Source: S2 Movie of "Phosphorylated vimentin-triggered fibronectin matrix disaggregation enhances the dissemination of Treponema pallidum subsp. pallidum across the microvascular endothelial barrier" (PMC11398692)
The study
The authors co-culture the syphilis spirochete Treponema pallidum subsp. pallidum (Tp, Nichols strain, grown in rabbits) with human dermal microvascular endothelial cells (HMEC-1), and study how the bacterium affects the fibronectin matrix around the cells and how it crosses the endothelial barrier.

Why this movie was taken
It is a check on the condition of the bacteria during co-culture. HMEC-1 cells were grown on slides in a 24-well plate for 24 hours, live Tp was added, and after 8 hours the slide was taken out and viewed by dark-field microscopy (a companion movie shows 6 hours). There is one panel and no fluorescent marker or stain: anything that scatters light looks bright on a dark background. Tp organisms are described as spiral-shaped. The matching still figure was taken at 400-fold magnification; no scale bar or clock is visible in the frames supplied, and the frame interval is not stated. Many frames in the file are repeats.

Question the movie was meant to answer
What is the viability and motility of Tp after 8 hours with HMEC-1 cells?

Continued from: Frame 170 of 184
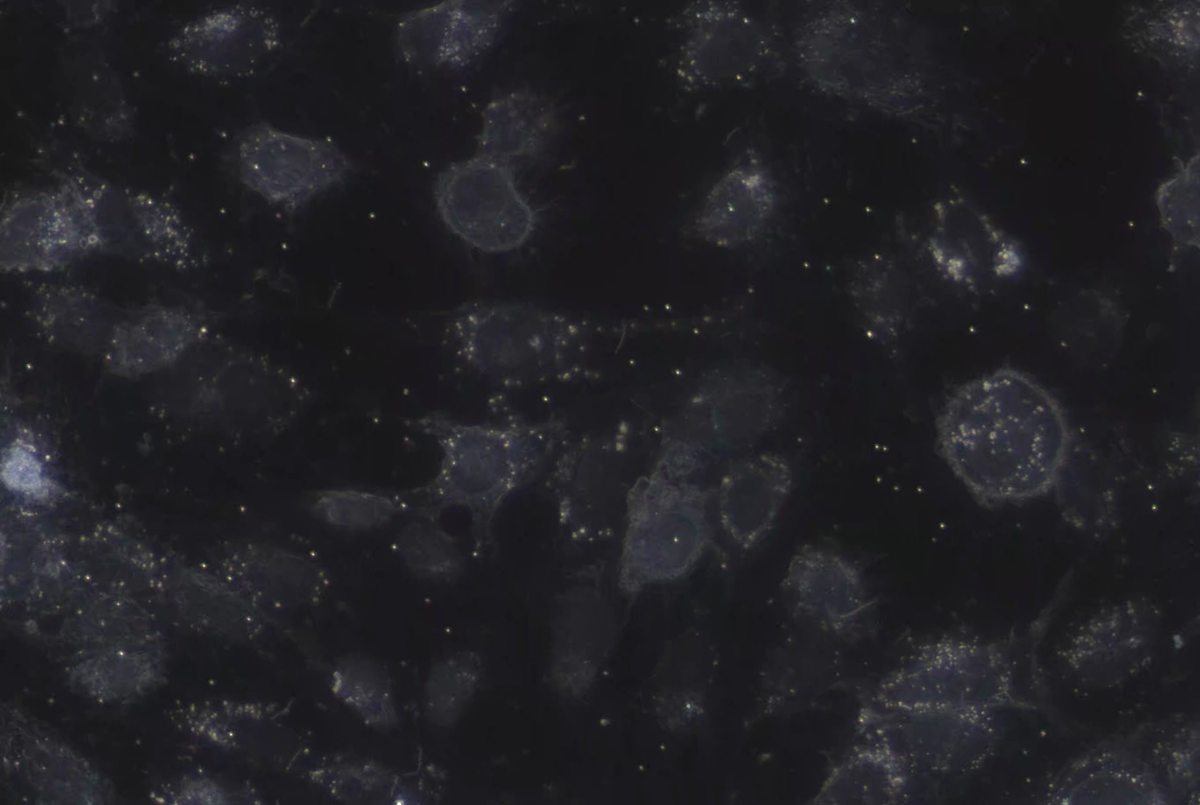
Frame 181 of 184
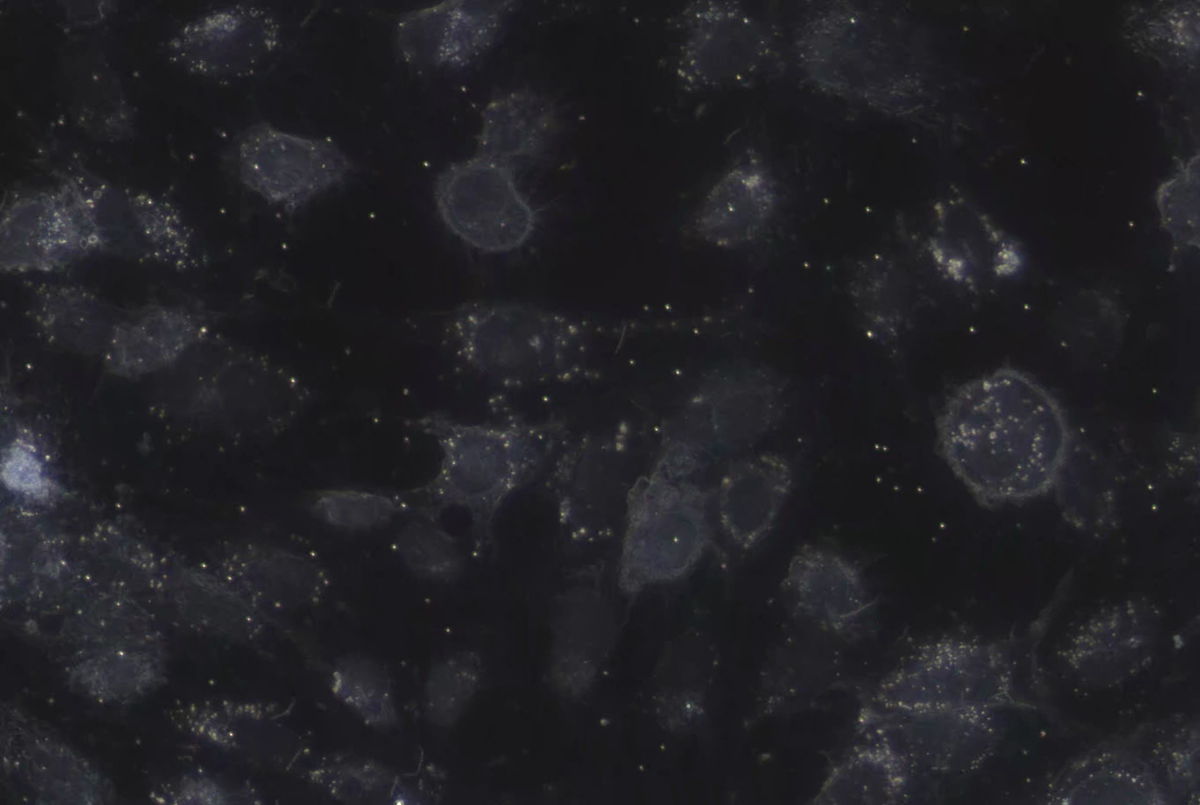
The tethered treponemes change by only a few degrees as the recording nears its end, while the loose one keeps travelling. In the gap farther from the central granular cell, one bacterium rocks about 3 degrees toward upright; its neighbour and the one in the distant gap lean over by a similar amount. Swings this small could come from flagellar torque, thermal wobble or flow, so they decide nothing. The loose treponeme covers another fifth of a body length over the spread endothelial cell, having moved a little over two body lengths since the recording began.

The treponeme at the granular cell's margin keeps its contact. The endothelial cells, including the rounded ones, hold their outlines and granule positions.

Taken together, slender, flexible treponemes persist after 8 hours, most of those followed are tethered and one is travelling. Their largest swings were shared, and flow explains those well. The small opposite turns and local flexing fit living bacteria but do not prove it. The movie does not show the bond, passage across the endothelium, or what fraction survives.

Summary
*Treponema pallidum* is driven by flagella turning inside its periplasm, and endothelial cells supply surfaces and matrix to which it can stick. A body held at one end can be swung by its own motors or, like a weathervane, by moving fluid. Both remain possible here. The clock is unknown, so times are frame numbers within one recording at 8 hours.

From frame 1 to 50, tethered treponemes in widely separated gaps swing toward upright in the same sense, by about 30 to 45 degrees, much of it between frames 15 and 22. They then vary by a few degrees: leaning together by 109, the pair near the central granular cell turning oppositely by 130, and the gap treponemes leaning together again by 170. A loose treponeme travels throughout, a little over two body lengths, through a gap and then over or under a spread endothelial cell. The treponeme at a granular cell's margin stays attached and flexes slightly near its free end. The endothelial cells do not visibly respond.

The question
The movie answers only in part. Treponemes are still slender, flexible and mostly attached after 8 hours, which fits viability, but shape is weak evidence: heat-treated, non-motile treponemes keep theirs [PMC6338379]. Most of the visible motion can be explained by flow. Distant tethered bodies turn together, a small speck drifts in the same general direction as their free ends swing, and the loose treponeme moves largely across its long axis, unlike a swimmer. In the 6-hour companion, blurred round bodies and treponemes drift together past still cells, so such preparations can carry flow. The best evidence for active motility is the flexing at the cell margin and the opposite turns at 109 to 130, but these are small and local flow or thermal wobble could cause them. Tethered motility after 8 hours is therefore plausible, not established. There is no killed control, no viable fraction, and no usable frame interval for speed.

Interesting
First, treponemes pivot about one end; the clearest has a base that stays put while its free end sweeps most of a body length. Stable attachment by a single pole, with the other free, is known from epithelial co-cultures [PMC13720188]. I am fairly confident of the end tether here, but not of its molecule. Tracking with labelled adhesins on fibronectin-coated, uncoated or blocked slides would test it.

Second, the tethered treponemes may be reporting flow. Turns shared by bodies hundreds of micrometres apart are hard to explain by independent motors. Confidence is high for the sharing and moderate for flow as its cause. Tracer beads, a sealed still chamber and heat-killed treponemes beside live ones would separate drag from motor work.

Third, one treponeme at a cell margin shows its coils as a row of beads, and late in the recording these keep their places along its body without steadily running along it. A rotating helix should show travelling coils, so this one may be held along its length, resting or dead. Confidence is low, because repeated frames, compression and the unknown sampling interval could hide rotation. High-speed recording at higher magnification would decide.

